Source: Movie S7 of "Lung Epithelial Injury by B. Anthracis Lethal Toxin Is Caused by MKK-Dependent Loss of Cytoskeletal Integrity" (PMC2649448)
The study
The authors expose primary human lung epithelial cells to Bacillus anthracis lethal toxin, a protease that cleaves most MAP kinase kinases (MKKs), and test barrier function, cytoskeleton, cell movement and wound repair. They also use chemical inhibitors of the MKK/MAPK pathways.

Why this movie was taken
It belongs to a set comparing untreated cells, toxin-treated cells, and cells given MKK1/2, p38 or JNK inhibitors singly or all together. Here normal human bronchial epithelial (NHBE) cells on collagen-coated coverslips were treated for 48 h with the p38 inhibitor SB203580 (listed at 10 µM), without toxin. Medium with growth factors was added to the whole dish just before filming. Single panel, grey-scale transmitted light (called bright field in the paper), no fluorescent marker, 20× objective. One image every 30 s for 40 min; the printed counter runs from 00 to 40, matching minutes. Scale bar 20 µm.

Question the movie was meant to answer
How do the shape, edge activity and movement of these cells behave when p38 is inhibited?

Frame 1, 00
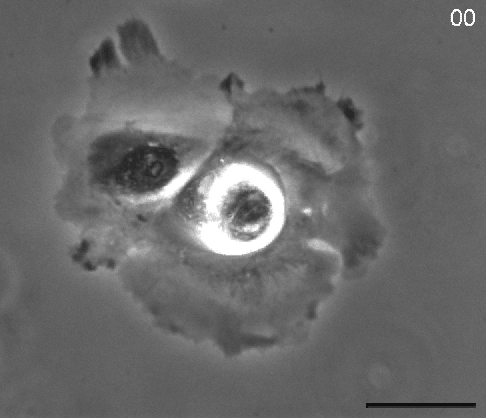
These are bronchial epithelial cells, which normally line the airway as a sheet and, when that sheet is broken, spread and crawl over the matrix to close it. Crawling depends on Rac- and Arp2/3-driven actin assembly pushing out a thin lamellipodium, integrin adhesions gripping the collagen, and myosin pulling the body forward. Growth factors stimulate this partly through MAP kinases. In other cells p38 acts through MK2 and HSP27 on actin, so 48 h of SB203580 tests whether edge activity and movement need p38 while the ERK and JNK branches are not directly targeted.

Here a small island, probably two cells and perhaps three, lies about 60 µm across with open collagen all around. The cells have kept the ability to spread: broad, thin lamellae surround the cell bodies. Dark, ragged patches along the free margin mark thicker folds, probably ruffles or lifted lamellipodia, and they occur on several sides, so no single front dominates. One cell has a low body with a visible nucleus and nucleolus. Its neighbour's body is tall and rounded, hence the intense halo; it could be contracted, preparing to divide or sitting on the others. One frame cannot show whether these edges are moving.

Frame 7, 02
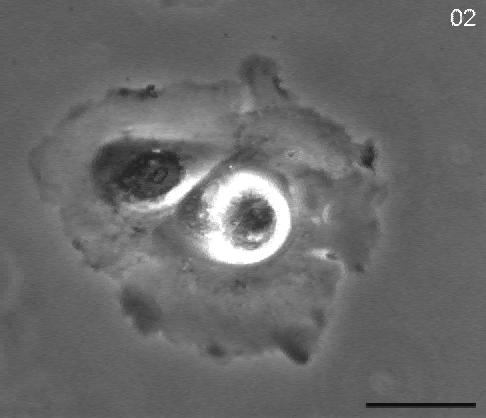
The edges are very much alive, so 48 h of SB203580 has not stopped fast lamellipodial assembly or retraction. Within about two minutes the low cell loses its two long, dark flaps: they shorten by roughly 10 µm and crumple back onto the margin as small folds. This is what a lamellipodium does when it fails to anchor to the collagen and rearward actin flow, probably helped by myosin, outpaces polymerisation. A bright, dark-rimmed body briefly appears there and may be a closing ruffle or macropinosome, though a fold would look similar.

Meanwhile the same cell pushes a smooth, thin lamella about 4 µm outward along its outer flank, and the margin beside the cell–cell boundary sends out a new lobe of roughly 8 µm. Dark ruffles also build at two corners of the opposite lamella.

Neither cell body travels relative to the other beyond the slight shift of the whole field, and the rounded cell stays rounded without dividing. Protrusion is therefore active but scattered, with no net migration yet.

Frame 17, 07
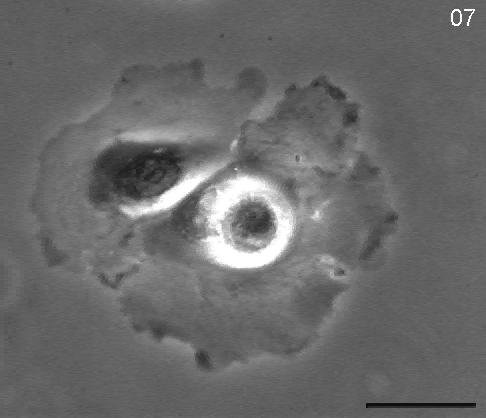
The two cells now protrude on either side of their shared border and partly separate there. The lobe beside that border curls into a dark ruffle within about a minute and withdraws; the rounded cell's side then starts again next to it. A narrow spur there broadens, away from the border, into a ruffle-fringed lamella about 6 µm beyond the old margin. The low cell follows with smooth lobes, advancing roughly 4 µm mostly between clocks 05 and 06. The far end of the larger lobe then slides about 5 µm along the margin, away from the cleft, by clock 07, so assembly can move sideways as well as outward. This cell also spreads at its opposite corner.

Between them, a cleft of bare collagen opens inward, so the edge contact or overlap has been lost locally, while the bodies stay apposed deeper in. Contact inhibition of locomotion, with protrusion redirected after touching, would fit, but so would random edge cycling with weak adhesion.

The far lamella throws out a dark flap that folds back by clock 07. Rac–Arp2/3 assembly probably still drives these cycles despite p38 inhibition; neither body moves by more than about 1 µm, as gains on several sides do not yet add up to one direction.

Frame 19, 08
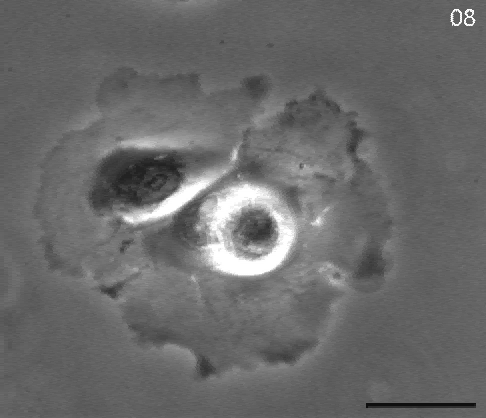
Both cells keep renewing their edges at rates of a few micrometres per minute, and assembly and folding occur at the same time in different sectors. The low cell's flat lobe goes on sliding along the free margin, away from the cleft: its leading end gains about 3 µm over the minute while the edge behind it barely advances, so actin assembly seems to be passing along the margin. Its lobe beside the cleft, thin and rounded a minute ago, darkens and compacts, so it is probably lifting or curling into a ruffle.

The rounded cell's lamella does the same: its upper margin draws back about 1 µm as ruffles fold inward, while a thin lobe spreads about 3 µm beyond a thickening ruffle on the side away from its neighbour. This pairing suggests that actin assembly restarts at the base of a failed lamellipodium, although the fold and the new lobe could be independent.

The cleft stays open and the bodies remain apposed deeper in. Allowing for a shift of the whole field, neither body has moved, so p38-inhibited edge activity still lacks a sustained front.

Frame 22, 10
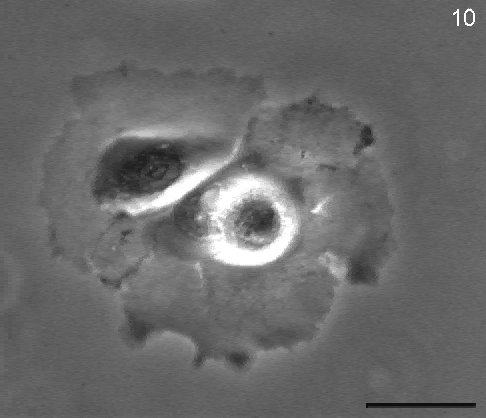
The low cell is now organising its scattered lobes beside the cleft into one broad lamella. Its near-straight edge fills the notch between them by about 2 µm and spreads sideways, away from its neighbour, by about 5 µm in roughly 1.5 minutes. Such steady gain suggests that actin assembly is outpacing rearward flow and that new adhesions are holding here. The dark lobe beside the cleft pales into this edge rather than withdrawing, so thickening does not always end in retraction.

The rounded cell's lamella also creeps into the cleft, which narrows; whether the membranes touch again is unclear. Elsewhere this lamella keeps cycling: the thin lobe from clock 08 darkens and shrinks, one ruffle condenses into a compact clump, and a corner protrudes about 4 µm beside a concave margin, probably under tension between adhesions.

The cell bodies stay in place relative to each other. With p38 inhibited, coordinated protrusion remains possible, but it has not yet become migration.

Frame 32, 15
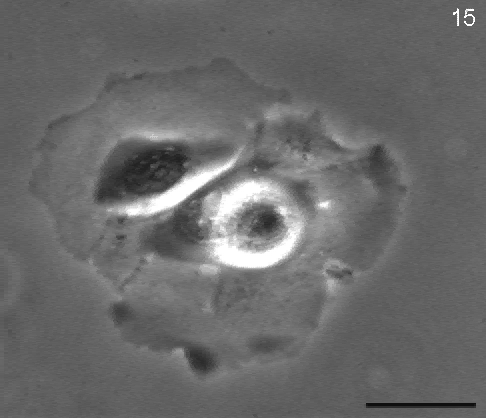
The rounded cell's lamella is redistributing its area, closing one gap as it gives up another sector. Along the margin opposite the cleft, its two corners send dark ruffles into the concave bay from both sides, and by clock 14 the bay is nearly filled, roughly 4 µm forward at its deepest. Actin assembly there, perhaps with new adhesions, has probably overcome the edge tension suggested earlier.

Near the cleft the reverse happens: ruffles fold inward and the margin draws back about 5 µm into a taut, concave edge by clock 15, while the adjoining corner pushes out about 3 µm. Myosin pulling between surviving adhesions would fit.

The low cell's outer corner slides rather than simply failing: the protrusion moves about 13 µm down the outer flank by clock 13, ending as a dark spike, while the edge it leaves draws back. It continues the sideways travel seen since clock 06. At the cleft mouth the cell extends 4–5 µm, probably touching or overlapping its neighbour.

Both bodies edge about 1 µm toward the opposite lamella, and the rounded one is now roughly 3 µm from where it began, so they creep. The dark, low mass beside the rounded body could be another cell beneath it, so this lamella's owner remains uncertain.

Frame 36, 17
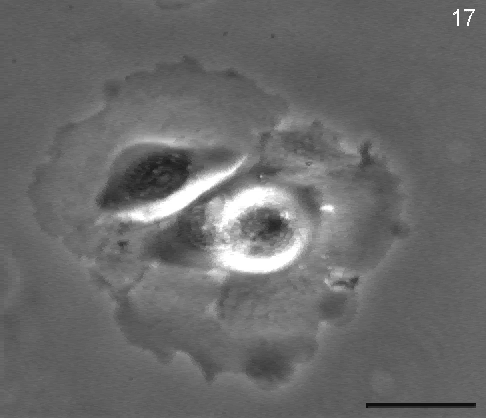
The lamella opposite the cleft is now the most productive part of the island, recruiting actin assembly into sectors that were quiet or concave. A dark lobe there pushes about 4 µm past the old margin. Beside it, a new rounded lobe emerges around clock 16 and fills a concave stretch by a similar distance within about a minute. Both advance while still dark, so a thick or lifted edge can be a growing one. The neighbouring ruffle, meanwhile, thins to a pointed spur, perhaps a strand held by an adhesion as the membrane around it withdraws.

At the other end of this lamella, the corner that had just pushed out beside the taut edge collapses into a narrow ruffle and draws back roughly 2 µm. The low cell starts another sideways-moving protrusion: a broad crest, raised on the cleft side around clock 15, slides about 6 µm away from the cleft along the free margin, then ruffles.

Competition for Rac activity or membrane could link these gains and losses, but independent local cycles fit too. Beyond the field's drift, the bodies creep by only about 0.5 µm.

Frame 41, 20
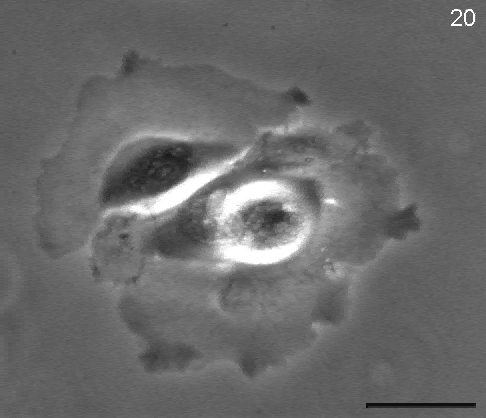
The most productive sector is already shifting, so with p38 inhibited the cells seem able to start protrusions but not to make one dominant. In the lamella opposite the cleft, the central dark lobe narrows to a point, its flank withdraws about 3 µm and the neighbouring spur is lost. Meanwhile a new lobe pushes out some 5 µm further along, thickening into a ragged ruffle. A dark lobe on the rounded cell's outer side gains about 3 µm, mostly by clock 18, then stalls and frays, as if actin assembly had outrun its adhesions.

Near the cleft, the narrow ruffle disappears and a scalloped edge refills the concave margin, so tension there was reversible.

The low cell's crest moves another 10 µm or so along the free margin, away from the cleft, and ends as a narrow dark peak while the edge it has passed draws back. Behind it, a dark corner reaches about 4 µm past the cleft mouth. At the far end a thin lobe spreads, leaving a notch beside the adjoining lamella; partial release of contact would fit, though overlap is hard to exclude.

Allowing for field drift, the bodies advance only about 0.4 µm, continuing their slow creep.

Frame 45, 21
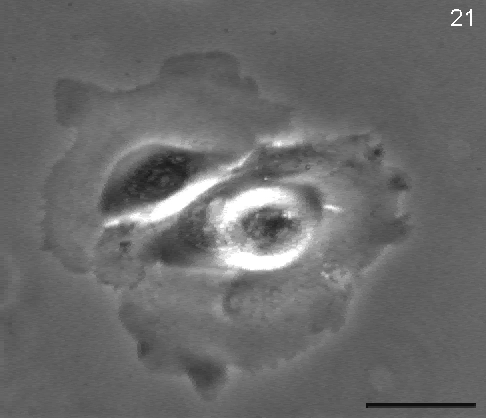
The low cell moves its protrusions around its free margin within one to two minutes, as old fronts are given up. A broad, flat lobe rises some 4 µm on the side toward the cleft, while the outer corner pushes out by a similar distance. Both start before the dark peak between them fades and the edge there draws back about 5 µm. New assembly therefore did not have to wait for that collapse, although growing neighbours could still have drawn Rac activity or membrane from it. The dark corner at the cleft mouth also retracts about 3 µm, so that reach was not consolidated. At the other end, the notch beside the adjoining lamella partly fills.

In the opposite lamella, the ragged ruffle largely flattens, then a dark, pointed lobe surges about 6 µm beyond the old margin next to it, mostly late in the interval. The rounded cell's frayed outer lobe withdraws about 2 µm as small ruffles form beside it.

After field drift, the bodies shift by less than 0.5 µm, although the rounded one has crept about 4 µm since the start: p38-inhibited cells still protrude quickly without a stable front.

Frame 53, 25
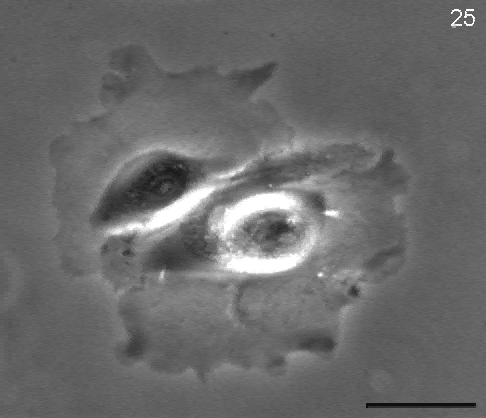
The low cell's protrusion now spreads sideways instead of maturing into a front. Its flat lobe first advances about 2.5 µm by clock 23, then its middle falls back about 6 µm while both ends stay active: one becomes a rounded lobe that has moved nearly 10 µm along the margin, away from the cleft, the other a dark, pointed spur. This repeats the sideways travel of earlier lobes. Waves that run around the edge are known from other spreading cells (PMC3914813), and actin assembly with inhibition behind it would fit; tension over poorly anchored membrane could also split the lobe. The outer corner narrows to a spike and collapses within about two minutes, probably hanging on a last adhesion.

In the opposite lamella the pointed lobe shrinks to a thin spike as corners on either side extend 3–4 µm and thicken. The rounded cell's ruffles condense into a compact clump beside a concave margin, while its other outer ruffles regroup.

The seam at the cleft dims and turns ragged, perhaps from renewed overlap. Both bodies shift by about 1 µm in four minutes, so fast edge turnover with p38 inhibited accompanies only a slow creep.

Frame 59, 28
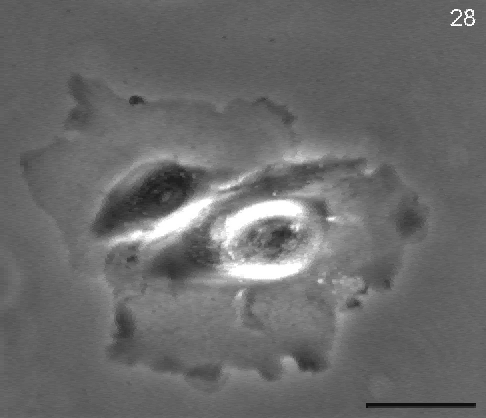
The low cell turns its lamella away from the cleft side toward its outer flank, withdrawing old protrusions while others move outward. By clock 27 the pointed spur has shrunk back about 6 µm into a small clump, which then merges with the margin. The rounded lobe divides: its inner part collapses into a compact clump and is drawn back about 8 µm, while a paler part slides on by about 6 µm to become a dark corner. Failed adhesion with actomyosin pulling would fit the first, continued travel of actin assembly the second. The outer-flank corner advances about 5 µm over the same three minutes, fastest before clock 27. Below it, the flank withdraws into a taut, concave edge, so the corner probably holds on the collagen. Beside the spur, a thin lobe spreads, then ruffles and recedes.

In the rounded cell's outer margin, a dark lobe bulges about 4 µm after clock 27 as the lobe next to it narrows. The opposite lamella folds one corner inward while others extend.

After drift, both bodies shift by about 1 µm, mostly together, much as in earlier intervals: the creep continues whichever edge sector happens to be gaining.

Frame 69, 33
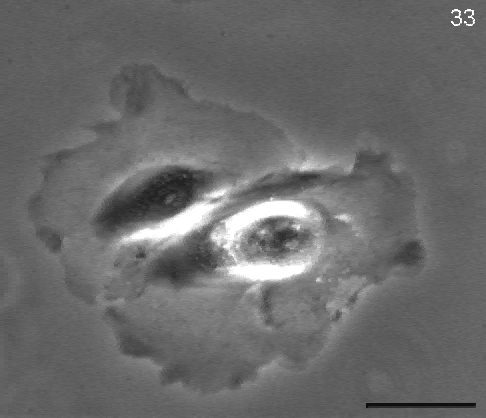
The low cell again runs a protrusion along its margin like a wave, as its lobes have done since clock 06, and more clearly than before. A flat lobe rises toward the cleft by clock 30, then its centre slides about 11 µm away from the cleft by clock 33, reaching about 6 µm beyond the old margin as it darkens into a ruffle. The edge behind it smooths and slopes back. Actin assembly advancing on one side while failing on the other would fit, though sliding membrane tension is possible.

The lobe moves toward an outer corner that ruffles and collapses by roughly 10 µm, mostly before clock 31. On the outer flank, the corner also draws back 3–4 µm as a thin lobe just below it refills the concave flank, so protrusion moves onward there too and the corner's hold on the collagen was temporary.

In the opposite lamella, a dark lobe broadens into a rounded front as both corners recede. The rounded cell raises a dark ruffle beside the cleft by clock 31, which persists.

The bodies creep together by about 1–1.4 µm in five minutes: with p38 inhibited, protrusion propagates around the cell while the cell bodies move slowly and no single front forms.

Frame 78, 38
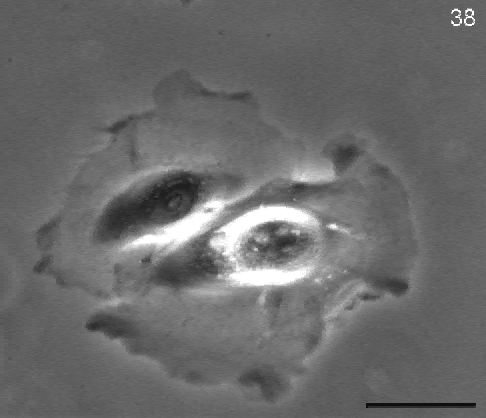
The low cell launches yet another wave over much the same route, so travelling assembly is now far likelier than chance local cycling. As the previous lobe darkens, crumples and falls back about 10 µm, a flat lobe has already risen roughly 4 µm on the cleft side by clock 35. Its peak then slides about 9 µm away from the cleft, and its trailing edge thickens into a ruffle. It follows its predecessor by about six minutes. Earlier crests left the same stretch near clocks 06, 15, 21 and 30, with a weak one near 10, so the spacing is some five to nine minutes: recurrent but irregular, as local recovery after each burst of assembly might give. The outer flank, meanwhile, spreads a lobe and then loses much of it.

The rounded cell's ruffle beside the cleft flattens by clock 35, then a dark lobe leans about 5 µm toward its neighbour; contact is unclear. Its outer dark corner shifts about 6 µm along the margin, away from the cleft. The opposite lamella extends at both ends while its middle smooths.

The bodies creep together by another 1.2–1.6 µm: p38-inhibited cells propagate protrusions and drift slowly, but do not polarise.

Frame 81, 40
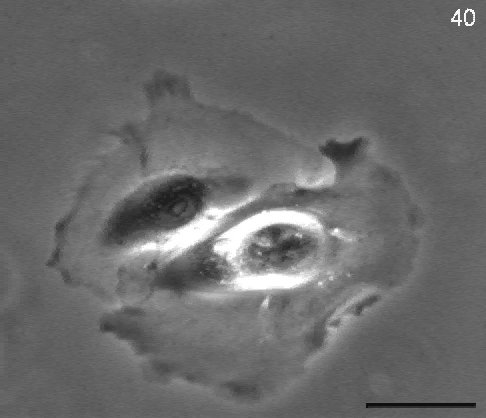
The low cell's latest wave ends like those before it, which supports travelling actin assembly. Its lobe slides about 4 µm farther from the cleft in roughly 1.5 minutes, narrowing and darkening as the ruffle trailing it disappears and the margin behind smooths. No new lobe has yet risen on the cleft side, but only four to five minutes have passed, within the spacing of earlier waves. The outer corner folds inward, leaving thin strands, perhaps held by old adhesions, and the outer flank draws back about 2 µm.

The rounded cell's lobe beside the cleft loses its pale fringe and condenses into a ragged ruffle. The low cell's edge now reaches close to it, so contact may be re-forming across the cleft mouth. The dark outer corner is lost by clock 39, with ruffles remaining toward the adjoining bay.

The bodies have stayed apposed without dividing and lie about 8 µm from where they began, roughly 0.2 µm/min, toward the rounded cell's outer side and the opposite lamella. Under SB203580 the cells therefore protrude vigorously and creep, without one cell forming a clear front and rear; only untreated cells can show whether p38 inhibition causes that lack of polarity.

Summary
Bronchial epithelial cells crawl when actin assembly pushes out lamellipodia, adhesions hold them on matrix and myosin moves the body. In this island of two or three SB203580-treated cells, the first step stayed vigorous. By clock 02 the low cell had lost two long flaps while new lobes spread. The border cleft opened by 07, partly filled by 10, and may have been bridged around 15 and 40. From about 06 onward, lobes repeatedly rose on the low cell's cleft side and slid along its margin, away from the cleft. Elsewhere fronts rose, ruffled and withdrew, as expected where adhesion is weak.

The bodies stayed apposed and neither divided. Both crept about 8 µm in 40 min, toward the rounded cell's outer side and the lamella opposite the cleft. The outline of the whole island shifted by a similar distance: the opposite margin gained several micrometres and the low cell's far margin lost several, while spread area changed by only about a tenth.

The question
With p38 inhibited, these cells keep a spread, irregular outline and fast, scattered edge activity; lobes gain or lose several micrometres within minutes (00–02, 20–21, 30–38). No single lobe stays dominant, yet the island creeps at about 0.2 µm/min (00, 20, 28, 40).

The movie answers the question partly. It clearly shows that protrusion, ruffling and retraction survive this treatment. In the set's untreated movie (S3), a disc-shaped cell loses one side from about clock 24 and is a crescent with one broad, smooth lamella by 40; nothing like that happens here. That fits impaired polarisation, but it compares one mostly isolated cell with one island, whose contacts alone could hinder polarity. It needs more cells and proof that p38 signalling was blocked.

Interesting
First, the low cell's lobes travel about 3–5 µm/min, and successive crests leave the cleft side about every five to nine minutes. They could be waves of Rac–Arp2/3 activity with delayed inhibition, or sliding membrane tension. Waves around the edge are known from other spreading cells (PMC3914813). I am confident that they travel, but not of the cause. Kymographs along the margin with LifeAct and a Rac sensor, with and without Arp2/3 inhibition, would test this.

Second, both bodies creep roughly away from the margin where the waves run. Weak adhesion there could let the opposite lamella win, or the cells could tow each other. Confidence is high for the creep, low for the cause. Traction microscopy, or cutting the seam by laser, would separate these.

Third, the rounded body becomes longer and less round from about clock 20, reaching roughly 20 µm from 17–18 µm. It may be relaxing contractility and spreading; approaching mitosis seems less likely. The opposite lamella keeps a seam at both ends, which hints at a third cell. The shape change is fairly certain, the cell count is not. Myosin phosphorylation imaging, a DNA dye and three-dimensional membrane imaging would test both.

